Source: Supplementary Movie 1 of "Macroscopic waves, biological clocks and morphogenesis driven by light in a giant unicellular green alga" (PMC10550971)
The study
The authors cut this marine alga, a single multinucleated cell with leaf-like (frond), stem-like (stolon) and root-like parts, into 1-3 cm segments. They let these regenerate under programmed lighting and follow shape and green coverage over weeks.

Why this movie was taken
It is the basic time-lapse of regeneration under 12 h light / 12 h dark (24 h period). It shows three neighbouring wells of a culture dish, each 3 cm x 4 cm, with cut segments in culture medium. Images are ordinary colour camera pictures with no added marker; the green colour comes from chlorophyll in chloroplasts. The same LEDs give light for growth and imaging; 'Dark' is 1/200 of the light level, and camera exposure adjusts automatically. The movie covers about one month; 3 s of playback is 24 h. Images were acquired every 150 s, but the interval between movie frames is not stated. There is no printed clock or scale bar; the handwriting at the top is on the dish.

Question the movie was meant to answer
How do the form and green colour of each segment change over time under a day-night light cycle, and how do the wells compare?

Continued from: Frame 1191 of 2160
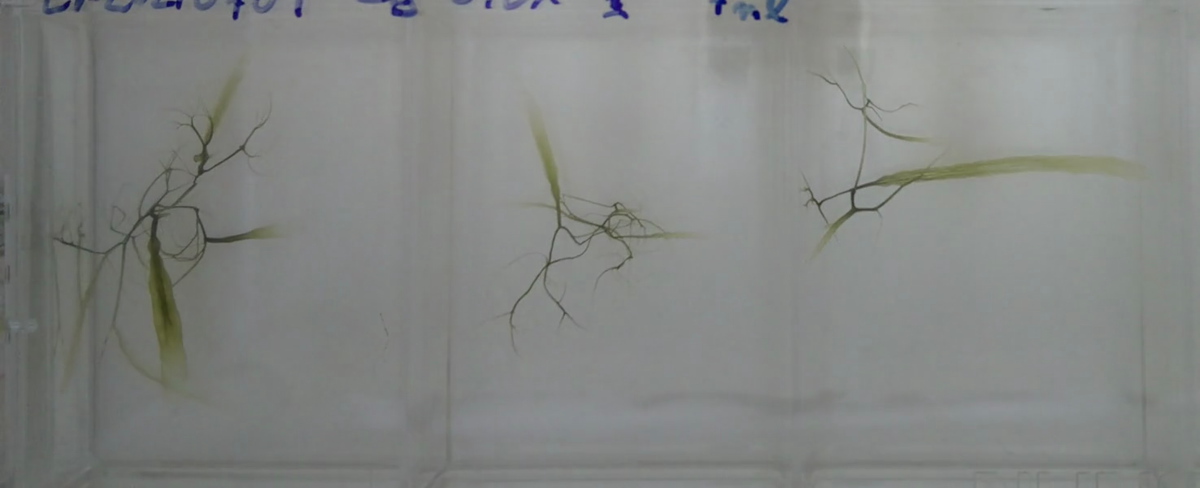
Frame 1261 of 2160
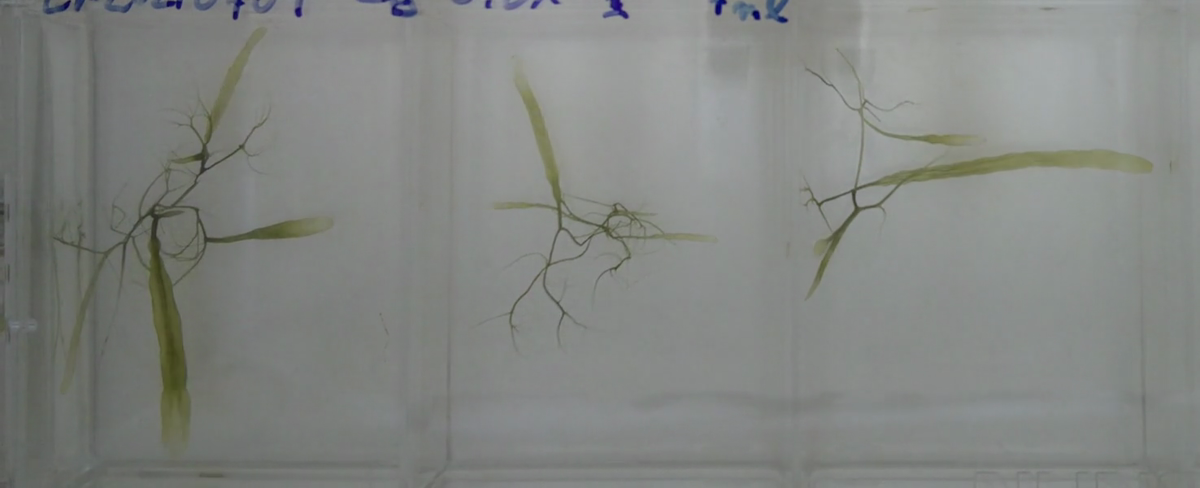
The left cell appears to be abandoning its longest old frond while reinvesting in young ones. Over about 23 hours the other fronds bottom out, refill within roughly eight hours, and begin clearing again, but that frond stays a ghost outline during the full-green phase and is nearly invisible by the end. Its chloroplasts were probably drawn back and not resupplied, perhaps an early stage of senescence; the wall's fate is unresolved.

The left cell's large node blade adds a rounded lobe beyond a waist. The faint tip already passes that level during early refilling, before the dark cap arrives, so the waist may record a pause between growth pulses. At peak filling its stalk and the looping processes are nearly colourless, then darken while blades remain green; the midline streak returns as the tip clears. The younger blade on the looping process widens and lengthens.

The bud on the upper frond's stalk becomes a short blade, supporting initiation from frond bases, and a short dark shoot starts at the left cell's main node. The middle cell's left-side shoot greens fully, and the right cell's lower node swells another bud.

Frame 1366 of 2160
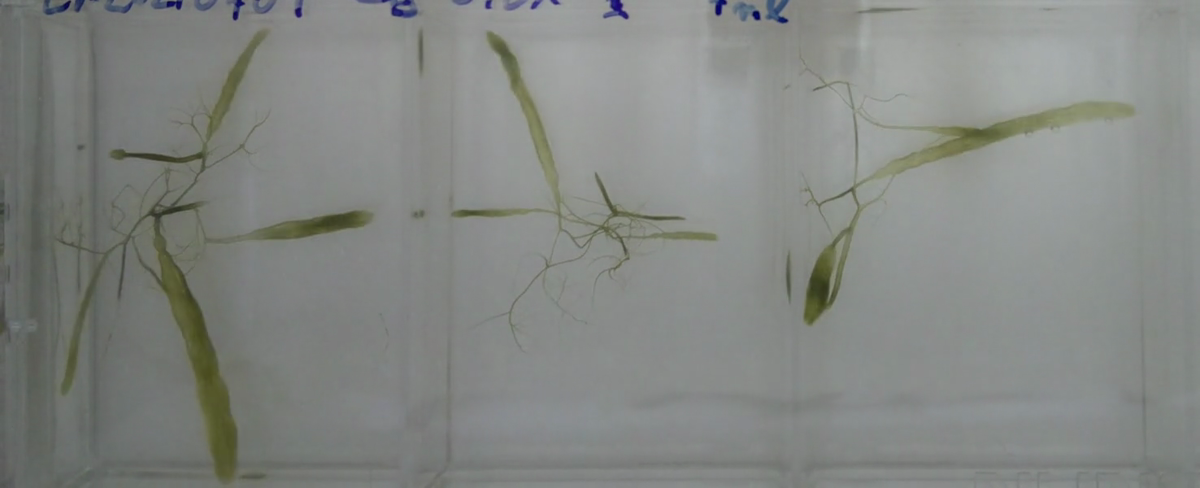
The cells are putting growth into the newest shoots as they run about one and a half chloroplast cycles over roughly 35 hours. In the left cell, the bud on the upper frond's stalk becomes a slender branch with a swollen dark tip, and the short shoot at the main node lengthens. The middle cell raises two dark, stout shoots from its right-hand tangle, and the right cell's lower bud becomes a broad blade. The left cell's largest blade and the right cell's long blade shift sideways as their tips near the dish walls, so growth there may now be confined.

The largest blade's midline streak persists through the emptied phase and into early refilling. It is therefore not a withdrawal funnel only, as I suggested; chloroplasts may park there, or travel both ways. Stalks darken while blades are green, the distal halves clear in about three hours, and the final refill is similarly fast.

The left cell's longest old frond does not refill in either full-green phase and has no visible outline, so its emptying was not part of the daily cycle and fits senescence or death of that organ. The other old frond, beside the dish wall, empties and greens fully with the rest, so age alone does not decide which frond is given up.

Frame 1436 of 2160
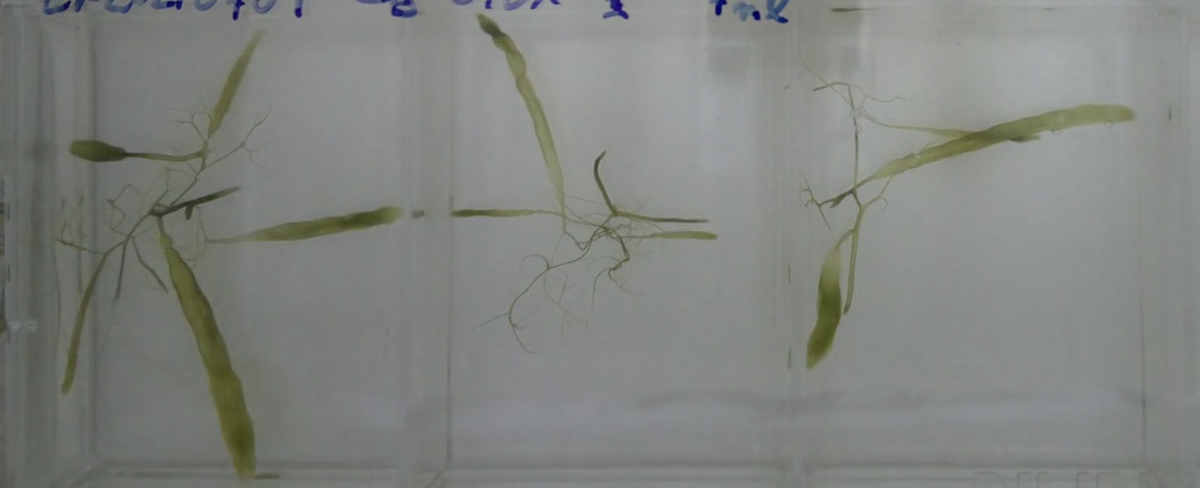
The cells complete one more chloroplast round trip in roughly 23 hours while extending their younger shoots. Blades stay full for about eight hours, stalks and thin processes then darken, and distal ends clear within the next four hours. By the end, the left cell's youngest long blade has a nearly colourless stalk and a dark distal half. Its chloroplasts thus seem to leave the stalk as a concentrated pulse that runs ahead before spreading, probably along cytoskeletal lanes.

In the left cell's largest blade, two or more lengthwise streaks run beside a pale margin when emptied, so "a midline streak" was too simple. Its distal half also keeps more green than the younger blade's vanishing tip, perhaps because transport out of a long blade is incomplete.

The left cell's swollen-tipped branch broadens into a club-shaped blade, its node shoot lengthens and buds a side branch, and the right cell's lower blade extends. The largest blade's tip slides along the dish wall, consistent with confined growth, while the right cell's long blade gains no clear length.

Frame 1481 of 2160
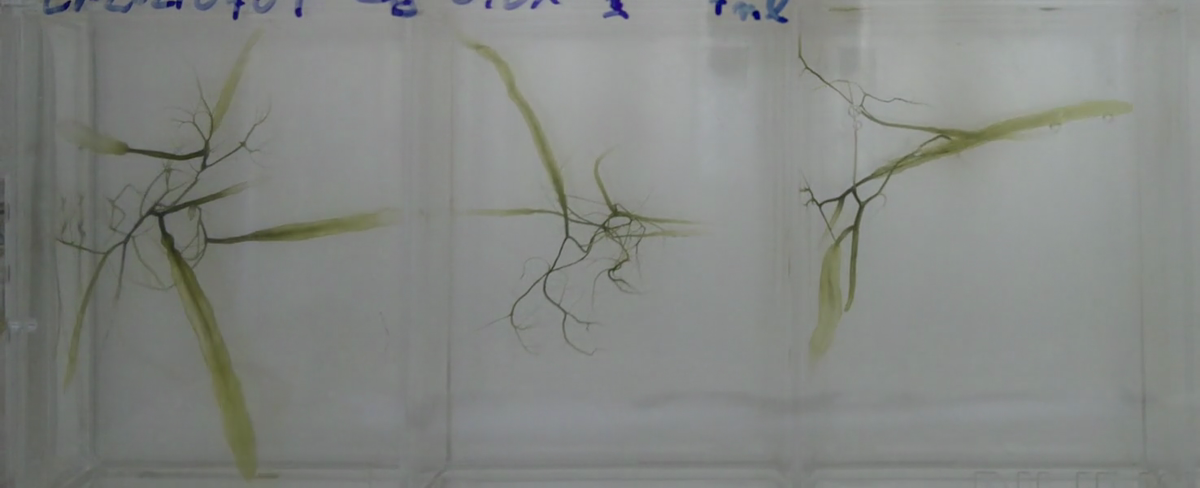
The cells finish refilling, hold their blades green, then withdraw chloroplasts again within about 15 hours. Nodes and fine processes darken by about hour 10 while most blades are still full, and the distal blades then clear within about three hours.

The right cell's lower blade behaves differently. A dense mid-blade band stays in place for about ten hours with a paler base behind it, and the blade thins before its neighbours do. My travelling "pulse" is therefore incomplete, because chloroplasts can also stay clustered locally, perhaps held by anchoring or uneven transport. The slender process beside this blade darkens along its length as the blade empties, so it acts as a reservoir and is probably stolon- or rhizoid-like despite its frond-like length.

The short shoot at the right cell's node roughly doubles before clearing with the fronds. The left cell's node shoot and club-shaped blade lengthen, and the middle cell's upper frond extends beyond waists, consistent with pulsed tip growth.

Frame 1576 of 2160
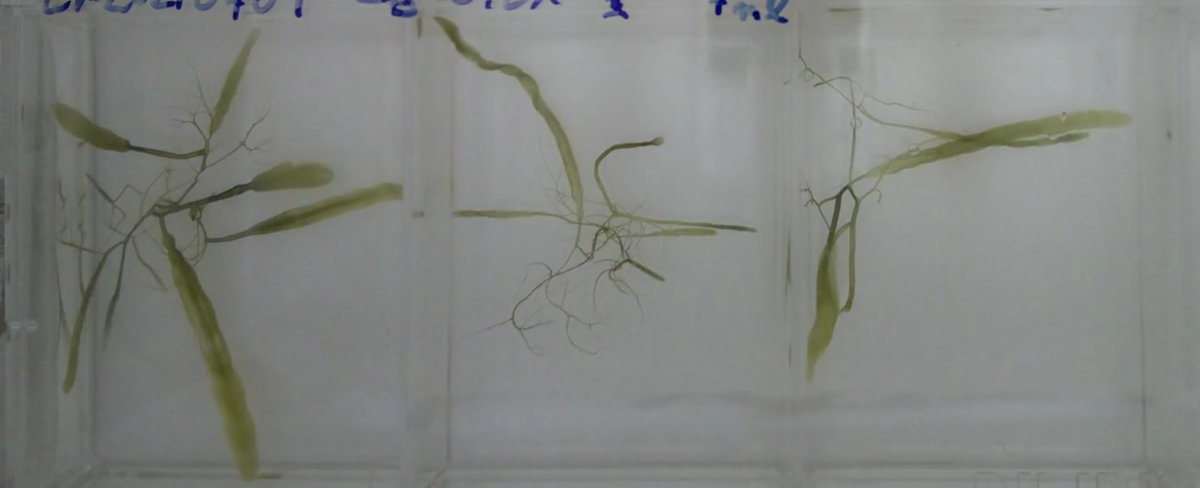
The left cell turns its node shoot from a narrow stalk into a flat frond while the cells run about one and a third chloroplast cycles in roughly 32 hours. The shoot's tip first widens into a paddle with a dark apex, then becomes two-lobed. One lobe soon overtakes the other, probably because growth concentrates at one apical site. Over the last day this blade more than doubles in length, advancing steadily whether green or almost empty, so wall extension does not wait for chloroplasts.

Its stalk stays dark even when its blade is full, while the stalk of the looping process's blade becomes nearly colourless, so a store need not empty completely. The new blade clears to a ghost within about six hours and regreens within about three, before the greyer phase ends, but the static largest blade keeps streaks and distal green. Short blades probably exchange chloroplasts more completely.

The middle cell lengthens its bent, dark-tipped shoot, and the right cell's lower blade extends modestly.

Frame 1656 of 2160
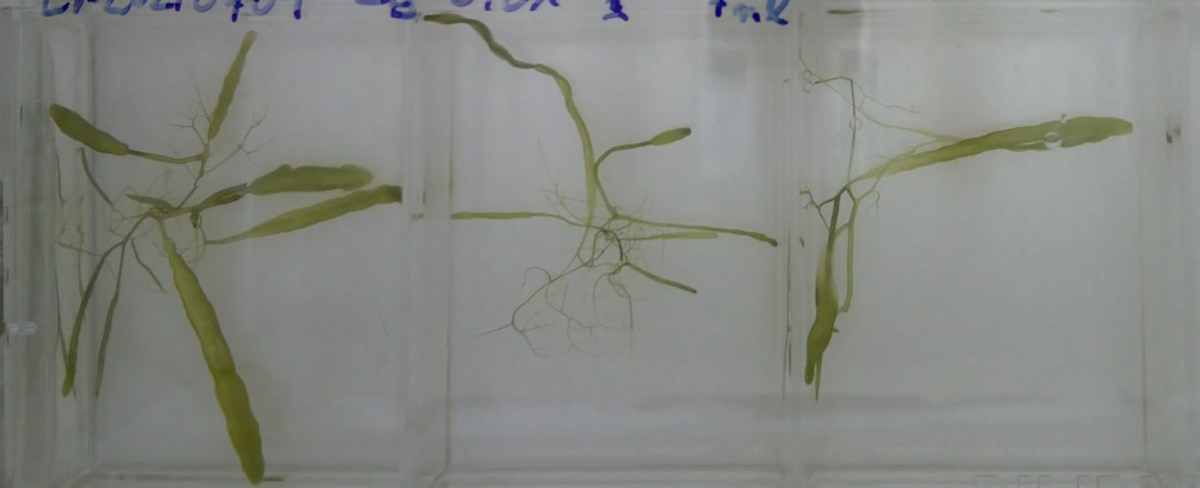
The left cell's youngest frond extends by tip growth while all three cells make one more chloroplast round trip in about 27 hours. Its blade gains roughly half its length at a near-steady pace, even when almost empty, yet the shoulder left by the outpaced lobe stays at the same distance from the stalk. New wall is therefore probably added near the apex, while older wall hardly stretches.

Stalks, nodes and the middle cell's fine processes darken while the blades are still green. The distal blades then clear within about four hours, stay low for at least four more, and refill within the next four. The left cell's static largest blade again keeps its streaks and some distal green.

The middle cell's bent shoot widens at its dark tip into a small club-shaped blade, repeating the stalk-then-blade sequence seen in the left cell. Its lower stout shoot lengthens, as do side shoots along the left frond's stalk. The right cell's long blade gains little, so growth still favours young apices.

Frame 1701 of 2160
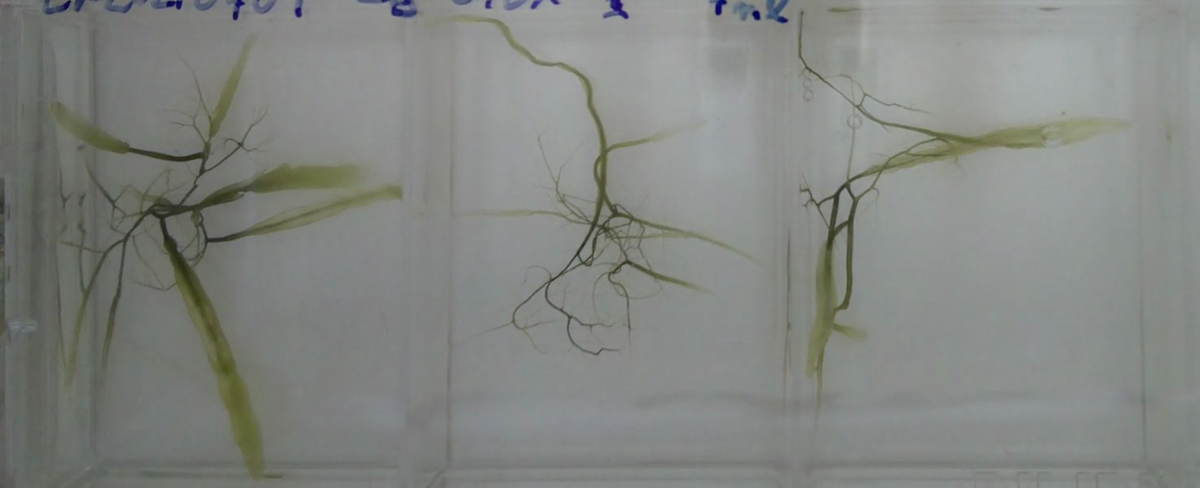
The cells pass from full green into withdrawal over about 15 hours, while the right cell starts another shoot. Its bud emerges near the lower end of the slender process, swells into a dark-tipped stub within about ten hours, then pales at the tip along with the mature blades. A shoot arising here makes that process more likely a stolon than a rhizoid.

Nodes and the middle cell's looping processes darken by about hour eight, while blades are still green and before the images turn greyer, again hinting at anticipation by a clock. Distal blades then clear over roughly five hours.

The blades empty differently. In the left cell, the largest and the wall-abutting blades clear along their margins around dense central streaks leading to packed stalks, whereas the youngest node frond fades from its tip with no obvious streak. Central cytoplasmic lanes probably become more prominent as fronds lengthen or mature.

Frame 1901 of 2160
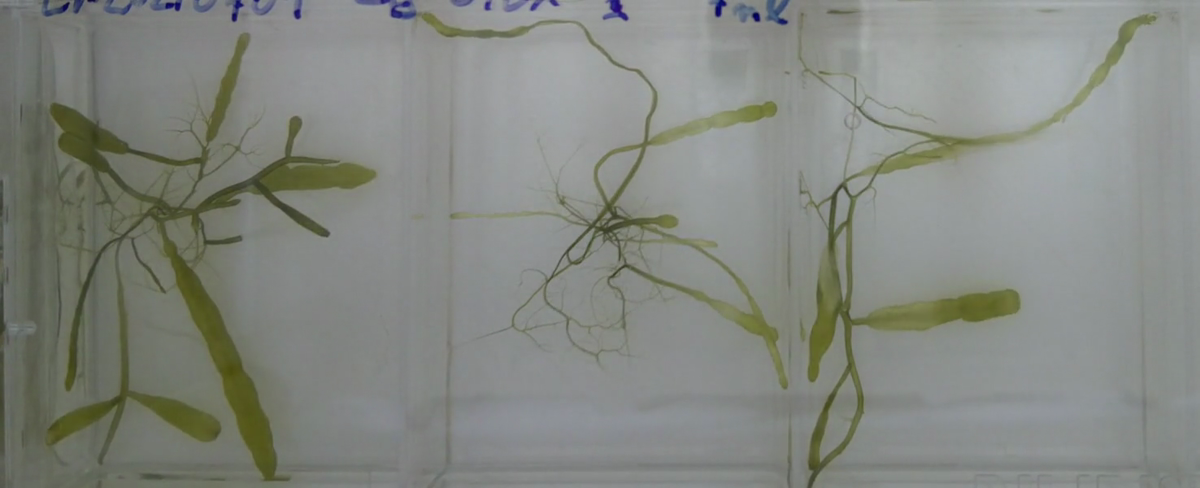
Over roughly 2.8 days, the cells turned several buds into fronds while giving up older ones. The right cell's stub is now a broad, several-lobed blade, and the process bearing it extends, forks and carries a second blade on one branch, so it acts like a stolon. The left cell carries paired blades on one stalk and new club-shaped shoots. In the middle cell the club tip of the bent shoot becomes a waisted blade, and a new shoot swells near the centre.

In the last day the right blade gains about a third, advancing near-steadily whether empty or full. Its waists therefore probably record rhythmic tip width, not growth pauses as I suggested. A different frond, borne by the slender shoot on that cell's old shaft, has grown out from beneath the long frond and up the side wall. The long frond itself fades from its tip over about two days and its distal half is gone.

The left cell's wall-abutting frond is gone too, leaving a dark stump. In its last bright phase it refilled only weakly and had paled, while its neighbour stayed green; once it emptied, it never refilled. Withdrawal before loss suggests die-back or shedding, perhaps behind a wound plug. The rest still cycles: distal blades clear within about three hours, then refill mostly within another three, and dark caps fade later.

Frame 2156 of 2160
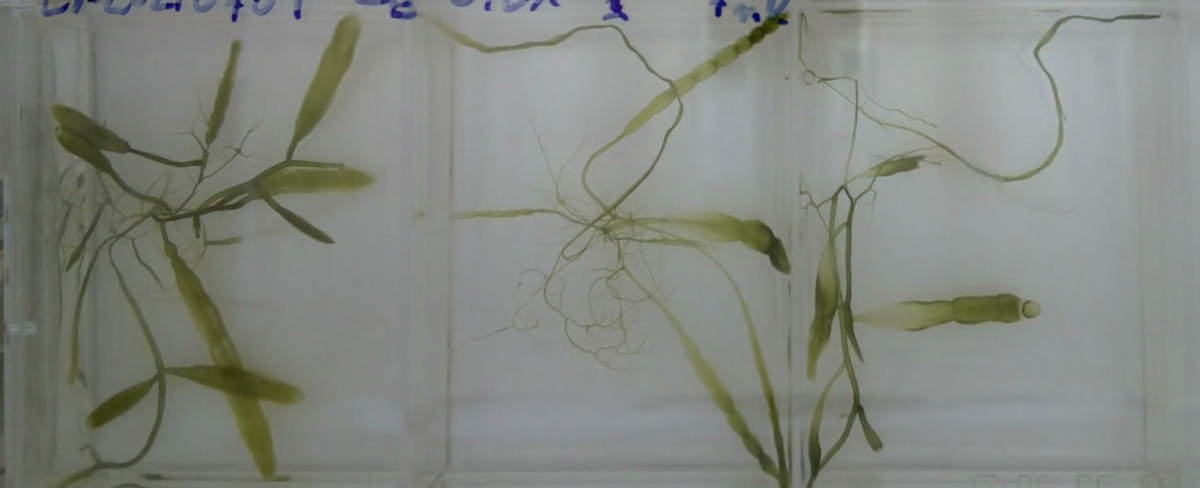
Over roughly 3.5 days, the cells turn recent shoots into large fronds, while mature organs follow different fates. In the middle cell, the small swollen shoot becomes a broad blade several times longer, and the blade on the bent shoot extends with several closely spaced waists, supporting rhythmic changes in tip width; the old upper frond remains a narrow band along the far wall. The left cell's small club-shaped shoot becomes a long blade and its paired blades enlarge, but its largest frond stays static.

The right cell's broad blade stops lengthening about two days before the end. A pale sphere at its tip persists when the blade empties, so it could be an altered apex or an attached gas bubble. The frond that had climbed the side wall from the old shaft now appears as a slender thread, perhaps turned edge-on or degenerating, and the distal part of the old long frond does not return. Meanwhile, a bud near that cell's lower fork grows into a short shoot.

The final cycle takes about a day. In the middle cell's broad blade, refilling moves chloroplasts from the proximal half to the distal half within about three to four hours, leaving the stalk pale; the green front again favours directed transport.

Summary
Each segment regenerated as one giant cell whose shared cytoplasm supplied new shoots and moved chloroplasts between organs. The images alternate between brighter and greyer phases of 36 frames each, so 72 frames make one 24 h day. By day 1, the left cell had a new branch and the other two had thin processes. Fronds were clear in the left cell by day 2.5, in the right by about day 6 and in the middle by about day 11. Later shoots arose from nodes, frond stalks and stolon-like processes, building branched bodies by day 30.

All three cells ran a 24 h chloroplast cycle, visible in their axes from the first days. Nodes, stalks and fine processes darkened while blades were still green; distal blades cleared over about 3–5 h around the change to the greyer phase, then refilled outward, usually within 3–8 h. This reciprocity fits directed transport, probably cytoskeletal, rather than pigment loss and resynthesis. Tips advanced at similar rates whether blades were full or empty, so wall extension did not depend closely on local chloroplasts. Older organs had limits: some fronds stopped growing, two left fronds and the distal part of the right cell's long frond emptied and were not refilled, and the loose fragments never clearly regenerated.

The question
Partly. The movie clearly shows form and green distribution changing: thin axes (frame 1) become branched cells with many blades (frames 1086 and 2156), while fronds and the rest of the cell exchange green daily. Frame 646 shows a full right blade; frame 1481 shows withdrawn blades beside dark stalks and nodes. Green area in all three wells falls at each change to the greyer phase and begins to rise well before it ends, so the wells share this rhythm almost in step, but they differ in form. The left cell makes fronds first and most abundantly, the right first builds one dominant blade, and the middle first builds a process network.

The movie does not establish cause. Stalks darkening before the greyer phase, and refilling before it ends, suggest anticipation, and chloroplast movement into and out of the apex is described as circadian in Caulerpa taxifolia (PMC4287348). Under a constant 24 h light cycle, however, clock and light response cannot be separated here. Three different starting pieces cannot explain the differences between wells.

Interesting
First, old fronds are given up selectively. The left cell's longest frond became a ghost around frame 1237 and never refilled; the frond on its looping process paled, emptied near frame 1840, where the kymograph's lower track ends, and left a stump; the right cell's long frond faded from its tip between about frames 1757 and 1885. Another old left frond kept cycling. Weak refilling before loss suggests senescence with contents drawn back, but mechanical damage is possible. I am confident of the losses, not the cause. Tracking these blades at full frame rate and staining their bases for new wall would help.

Second, full blades show dense apical caps, and emptying mature blades show lengthwise streaks. These may mark an apical trap and cytoskeletal lanes. The patterns are clear; the mechanism is a guess. Imaging chloroplast autofluorescence with microtubule- and actin-disrupting drugs would test it.

Third, closely spaced waists form on elongating fronds, strikingly in the middle cell at frame 2156. Tip width probably varies rhythmically, perhaps with turgor or wall supply; I am moderately sure. Marking the wall with beads under different day lengths and constant light would show whether each waist records one cycle.

